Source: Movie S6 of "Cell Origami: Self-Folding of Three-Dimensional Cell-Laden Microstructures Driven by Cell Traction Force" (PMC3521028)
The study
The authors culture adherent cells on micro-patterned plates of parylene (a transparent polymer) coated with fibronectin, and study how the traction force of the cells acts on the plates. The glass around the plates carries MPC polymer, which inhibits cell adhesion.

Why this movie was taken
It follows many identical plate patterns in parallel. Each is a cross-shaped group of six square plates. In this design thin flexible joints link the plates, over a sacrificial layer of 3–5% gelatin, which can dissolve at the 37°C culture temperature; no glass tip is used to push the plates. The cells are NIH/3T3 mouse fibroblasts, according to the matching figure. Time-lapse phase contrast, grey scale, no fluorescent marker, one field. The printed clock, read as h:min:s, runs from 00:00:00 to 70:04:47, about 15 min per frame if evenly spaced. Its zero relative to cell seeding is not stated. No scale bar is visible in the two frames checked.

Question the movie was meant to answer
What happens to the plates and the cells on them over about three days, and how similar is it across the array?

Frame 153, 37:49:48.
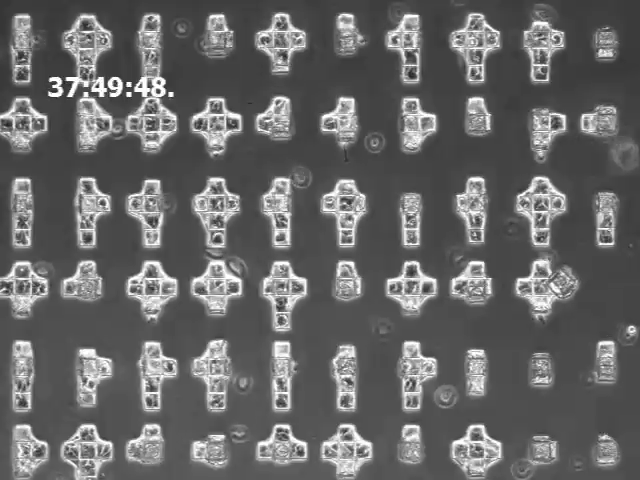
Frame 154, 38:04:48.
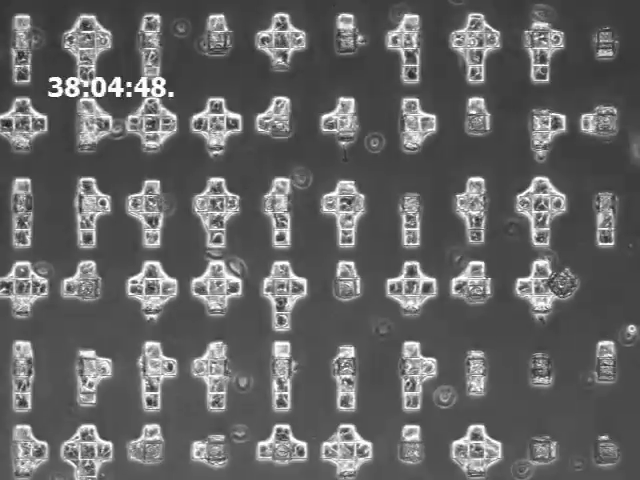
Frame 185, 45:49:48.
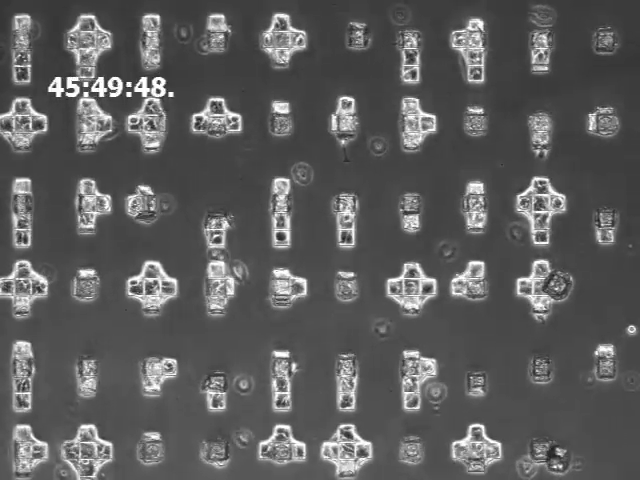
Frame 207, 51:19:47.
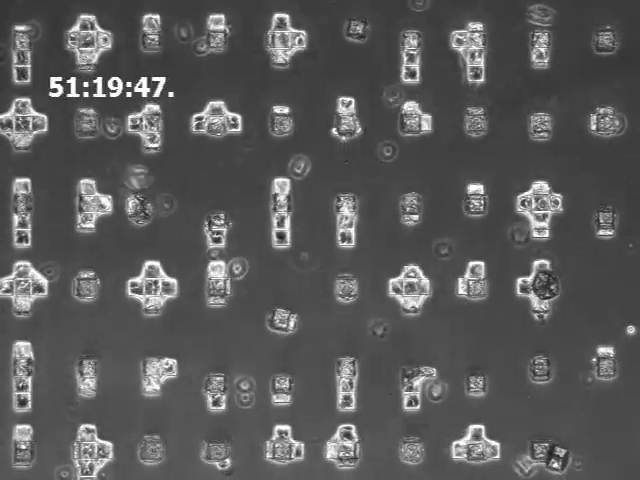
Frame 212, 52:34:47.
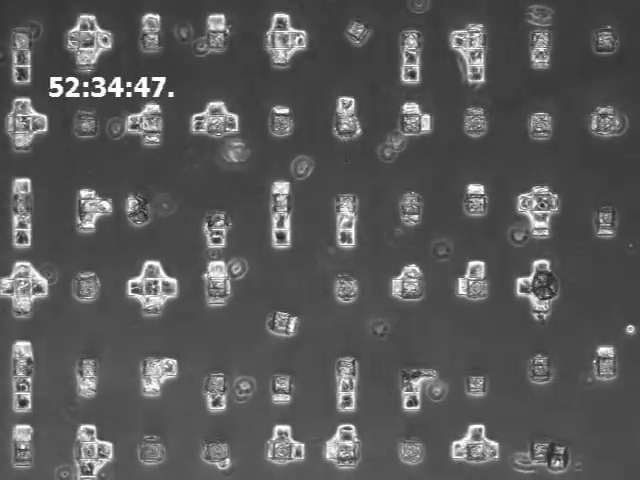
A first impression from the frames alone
Plates turn pale before they foreshorten, possibly a visible sign of release. Seen: in several nets the long-arm plates stay dark and textured for many hours, then look uniformly bright at about full length, and only afterwards shorten. Row three's ninth and tenth nets look dark at 43:49, paler at 45:49, and shorten over the next hours; the eighth does the same around 41:49–45:49. Established: phase contrast changes with height, tilt and cell thickness. Inference: paling may mark a plate that has lifted off the gelatin but not yet swung up, so release, so far only inferred, could be read directly. Row four's eighth net keeps pale top and left plates for over 20 h, so release alone may not be enough to fold a plate. Early paling of row four's seventh tip at about 10 h was not followed by folding for many hours, so it is not a perfect predictor.

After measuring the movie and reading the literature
Plates usually brighten as they tilt, not before
In this three-day movie of plates folded by cells, 56 of the 78 single-hinge plates that clearly turned pale did so within about 45 minutes of starting to shorten, and only 10 did so clearly earlier, so paleness is not a dependable early sign that a plate has come loose.

Release itself cannot be seen here: there is no height or gelatin signal, so the proposed meaning of paling could only be tested by its timing.

Fibroblasts pull on cross-shaped nets of six plates until the plates swing up. The first reader proposed that a plate turns pale when it leaves the gelatin, before it swings. I followed edge position and interior brightness for 168 single-hinge plates and 50 long arms.

Paling is real but usually not early. Of 112 scored single-hinge folds, 78 paled clearly; 56 did so within three frames of shortening, 10 earlier and 12 later. A stricter definition of shortening gives 54 and 7. The other 34 did not pale clearly, and side plates of rows one, three and five rarely did (6 of 23), so tilt does not always brighten a plate. Top plates usually drop to about 0.73 of their length within 15-45 minutes and then close over hours. A pale plate that looks nearly full length may already be tilted.

Among the named nets, the tips of row three's eighth and ninth nets shorten while dark, and the tenth does both together. What pales at full length in nets eight and nine is the inner arm plate. Here the reader's order holds: 21 of 30 inner plates were pale in the two hours before folding. But the brightening belongs to the tip's fold: +46 against +3 in controls, in 7 of 10 late events. Afterwards, pale and darker inner plates folded equally often, 11 of 15 each. Halo, gathered cells or slight tilt could cause it; this is untested.

Row four's eighth net has a pale top plate that never folds, as stated, but its left plate stays dark until it shortens. Row four's seventh tip most likely shows a cell event.

Several results lean the other way. Top plates brighten slightly before shortening (+15 versus +5), 6 of 36 pale clearly early, and fold chance rises with brightness. Plates in S4 fade near full length. Against release as the cause, one S3 plate pushed loose but flat stays dark, though it lacks a joint, and two top plates stay pale for over a day without a scored fold.

The paper's text and the figures of this experiment describe gelatin release and folding counts, not contrast or timing. The sound conclusion is a caution: in this movie, a pale plate is usually tilting, or is an inner plate whose tip has folded. Only a height measurement could show whether a minority is released and waiting.

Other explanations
Release-before-folding marker: about 12%. For: 21 of 30 inner plates pale before they fold; early rise and 6 of 36 early cases in top plates; fold chance rises with brightness; S4 plates fading near full length. Against: 56 of 78 coincide with shortening; tips of row 3 nets 8 and 9 shorten while dark; pale and darker inner plates fold equally often, 11 of 15 each; three top plates pale for 109-127 frames, two of them with no scored fold; in S3 one pushed flat plate reads 115-134 over frames 5-61, with one reading of 147 at frame 45 when background also rose, versus 138 before (fixed box, plate without a joint).

Cell crowding or growth: about 40% as a contributor to slow brightening. For: slow drift in plates that stay put. Against as sole cause: steps at folding.

Focus or illumination: about 5% as main cause. For: gain jumps at 55 and 109; cubes darken together at 154 and 263. Against: plates change at different times and matched controls do not.

Cell division, rounding or a floating cell: about 80%, row 4 net 7 tip only (1 plate).

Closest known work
Nearest: PMC3521028 (opened, source). Same movie and release-then-fold scheme; no measure of contrast against folding. 
PMC5852161 (passages opened): 3T3 origami released by alginate lyase; same principle, chemical trigger; no brightness cue in passages read. 
PMC6710780 (passages opened): model of folding angle; no release imaging in passages read. 
PMC4437908 (listed only, not opened): capillary folding, no cells. 
Left as new: only the timing counts, which are mainly a caution on reading phase contrast. That phase contrast changes with tilt and edge halos is established knowledge.

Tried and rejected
Brightness as predictor: weak for single-hinge plates and none for inner plates. 
Stricter shortening threshold: same conclusion. 
Centre plate across a side-plate fold: no change, +1.3 (n=21) and +2.5 (n=27), so not every neighbour's fold brightens a plate. 
Joint-line tracking: too noisy to exclude an inner-plate tilt of 20-30 degrees. 
S2 correlation -0.67, but only 96-99 grey levels. 
S3 left plate: boxes do not match in position, not used. 
Searches: no paper on reading release by phase contrast.

